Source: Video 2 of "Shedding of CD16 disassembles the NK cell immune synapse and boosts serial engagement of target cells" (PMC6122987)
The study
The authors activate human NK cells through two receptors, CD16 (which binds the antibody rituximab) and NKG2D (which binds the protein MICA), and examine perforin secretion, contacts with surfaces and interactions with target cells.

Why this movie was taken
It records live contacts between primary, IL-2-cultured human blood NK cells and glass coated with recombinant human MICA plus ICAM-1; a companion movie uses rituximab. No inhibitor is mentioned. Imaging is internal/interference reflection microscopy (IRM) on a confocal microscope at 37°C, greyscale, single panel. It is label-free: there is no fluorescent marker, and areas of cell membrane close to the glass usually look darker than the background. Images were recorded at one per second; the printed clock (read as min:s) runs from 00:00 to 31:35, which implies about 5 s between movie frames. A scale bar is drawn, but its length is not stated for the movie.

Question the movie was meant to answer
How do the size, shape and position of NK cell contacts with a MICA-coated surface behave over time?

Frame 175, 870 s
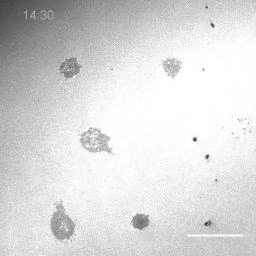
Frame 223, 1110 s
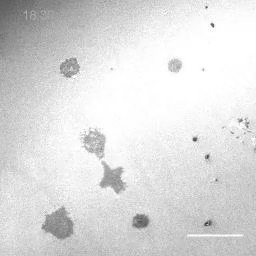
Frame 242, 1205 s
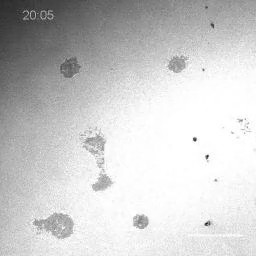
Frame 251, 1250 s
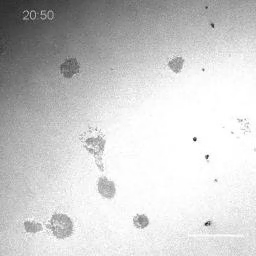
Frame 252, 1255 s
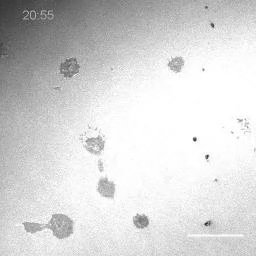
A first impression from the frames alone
Several cells shift late from compact contacts with brief probes to long-lived distant footholds. In the frames, the central contact is compact and nearly round from about 270 to 850 s. It then builds a large foothold, gives it up, and relocates in another direction. Over the same later period the lower round cell makes two-armed shapes and separate feet, and the two-lobed cell elongates and drops a distant patch. Earlier protrusions were mostly short and attached. One inference is that MICA contacts have a quiet phase followed by a searching or kinapse-like phase, perhaps as NKG2D is internalised or local ligand is used up. Medium, temperature or light exposure could also cause it. The strip-like cell stays compact between probes and the smallest cell shrinks, so the change is not universal.

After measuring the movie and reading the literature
Some settled killer cells later step sideways
On a MICA-coated surface, three of the five natural killer cells measured in this one movie built larger, longer-lasting footholds beside their compact contact later in the recording (from about 14 to 25 minutes), a period left out of the paper's 6-minute contact-shape plots, while two cells did not.

NK cells stop on surfaces bearing MICA, and the source paper treats this contact as the stable counterpart of a motile CD16 contact. Does the stop last? In this movie it does not for three of five cells. One movie with five cells cannot establish a trend (sign test p=0.50), and no control separates contact age from imaging time.

The central cell is the clear case. From 4.5 to 14 min it is a compact disc with almost no outlying contact (mean 0.1 µm2). It then extends a dark, uniform foothold for 520 s, peaking at 68 µm2, loses it, and builds another in a different direction that lasts to the end. The lower cell keeps its home while its side feet grow from brief 5-15 µm2 probes to 195 s and 48 µm2, although a loose threshold hides this rise. The two-lobed cell elongates only after about 24 min and was also spread at the start. The strip-like cell probes less later, and the smallest only shrinks. Drift and repeated frames do not explain the main case.

Order offers a clue. In all three responders a foothold appears before the home contact has clearly weakened. In the central cell the lead is 55-240 s depending on threshold. Lagged correlation agrees in that cell but peaks at zero lag in the other two. Loss of home contact therefore need not come first. This mildly disfavours local MICA exhaustion without excluding it. The apparent later recovery of the central home is mostly new spreading toward the second foothold. NKG2D does fall after an hour on MICA (Figs. 2D and S5L), but nobody stained it here at 15 min. Light exposure is also open.

The paper does not describe this behaviour. It calls MICA contacts symmetrical and static. Figure 6C is the same field limited to the first 6 min: movie frames 1-72 reproduce it by eye and the longer movie does not. Its area and circularity plots stop there too. The 45-min tracks (Figs. 6F, S5D) are not split by time and are compatible with these small shifts.

The kind of event is known. T cell synapses symmetric at 5 min polarise by 20 min as WASP falls (PMC7049817), and the NK stop on MICA is partial and dose-dependent (PMC2707003). What remains as possibly new is late symmetry breaking by some NK cells on MICA with no added inhibitory ligand. It is a lead. For contact shape, the paper's quantified stability covers the first six minutes.

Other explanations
1. Ordinary variability, cells alternating between arrest and probing. For: 3/5 cells, staggered onsets, early lobing of the two-lobed cell, the strip cell's opposite change, sign test p=0.50. Against: progressive growth of the lower cell's probes and near-silence of the central cell for 10 min before onset. About 55%; compatible with the best explanation as a description.
2. Falling surface NKG2D. For: after 1 h on MICA, NKG2D is about 0.6 of control in Fig. 2D and about 0.5 in Fig. S5L (read from plots), and arrest scales with MICA dose. Against: no 15-min measurement, no stain here. About 20%, untested.
3. Local MICA used up. For: footholds enter fresh glass; home becomes patchy; home re-spreading is mostly on one side. Against: footholds appear while home coverage is still near baseline (3 of 3 cells); slow weakening of signalling without loss of contact is not excluded. About 12%.
4. Light, temperature or medium change. For: continuous scanning for 31 min, no unexposed control, one cell shrinking. Against: low laser power, 37°C, 5% CO2; responses differ between cells. About 20%.
5. Drift, focus, splice or display artefact. Against; compact and extended cells share the same frames. Under 3% for the central cell; the lower cell's rise is threshold-sensitive.
6. Foothold is a second cell. Growth from the home edge and visible necks argue against. About 7%.
Causes 2-4 can overlap with 1, so these do not sum to 100%.

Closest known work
Nearest in kind: PMC7049817 (opened by passages). Mouse naive CD4 T cell synapses are symmetric at 5 min, elongated and regaining motility by 20 min, with WASP and actin foci falling. Same: sequence and time scale. Different: T cell, TCR ligand, actin measured.
Nearest in system: PMC2707003 (opened). NKG2D/MICA gives symmetric spreading and a stop signal; contact on anti-NKG2D contracts at 6-12 min; more MICA, more time stopped, so the stop is partial. Imaging up to 30 min; symmetry was broken by inhibitory receptor ligation.
PMC5775504 (opened by passages): T cells alternate between stable synapse and kinapse on uniform anti-CD3+ICAM-1.
PMC6122987 (source, opened): MICA contacts stable over 6 min.
Sims et al. 2007 (Cell), synapse symmetry breaking and relocation: known only from citations in checks, not opened.
What is left as new: late foothold-making by some human NK cells on MICA+ICAM-1 with no added inhibitory ligand, and foothold-before-home-loss order in three cells. Eight searches found no report of it in openly licensed titles and abstracts; the full text of PMC2707003 was not read end to end.

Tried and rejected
Clock error: rejected. Drift and repeated frames: rejected; the first debris-centroid check lost particles and was replaced by registration. Threshold artefact: rejected for the central cell, but threshold 16 hides the lower cell's rise. Synchronous switch at 14 min: not supported. Universal fall in circularity: not supported. A fixed 230 s delay between foothold and home loss: withdrawn, 55-240 s by threshold. Recovery of the old contact in place: largely withdrawn, since re-coverage is mostly on the side of foothold 2. Lag test: clear in one cell, peaks at zero in two; frames are autocorrelated, so no p-value from them is claimed.

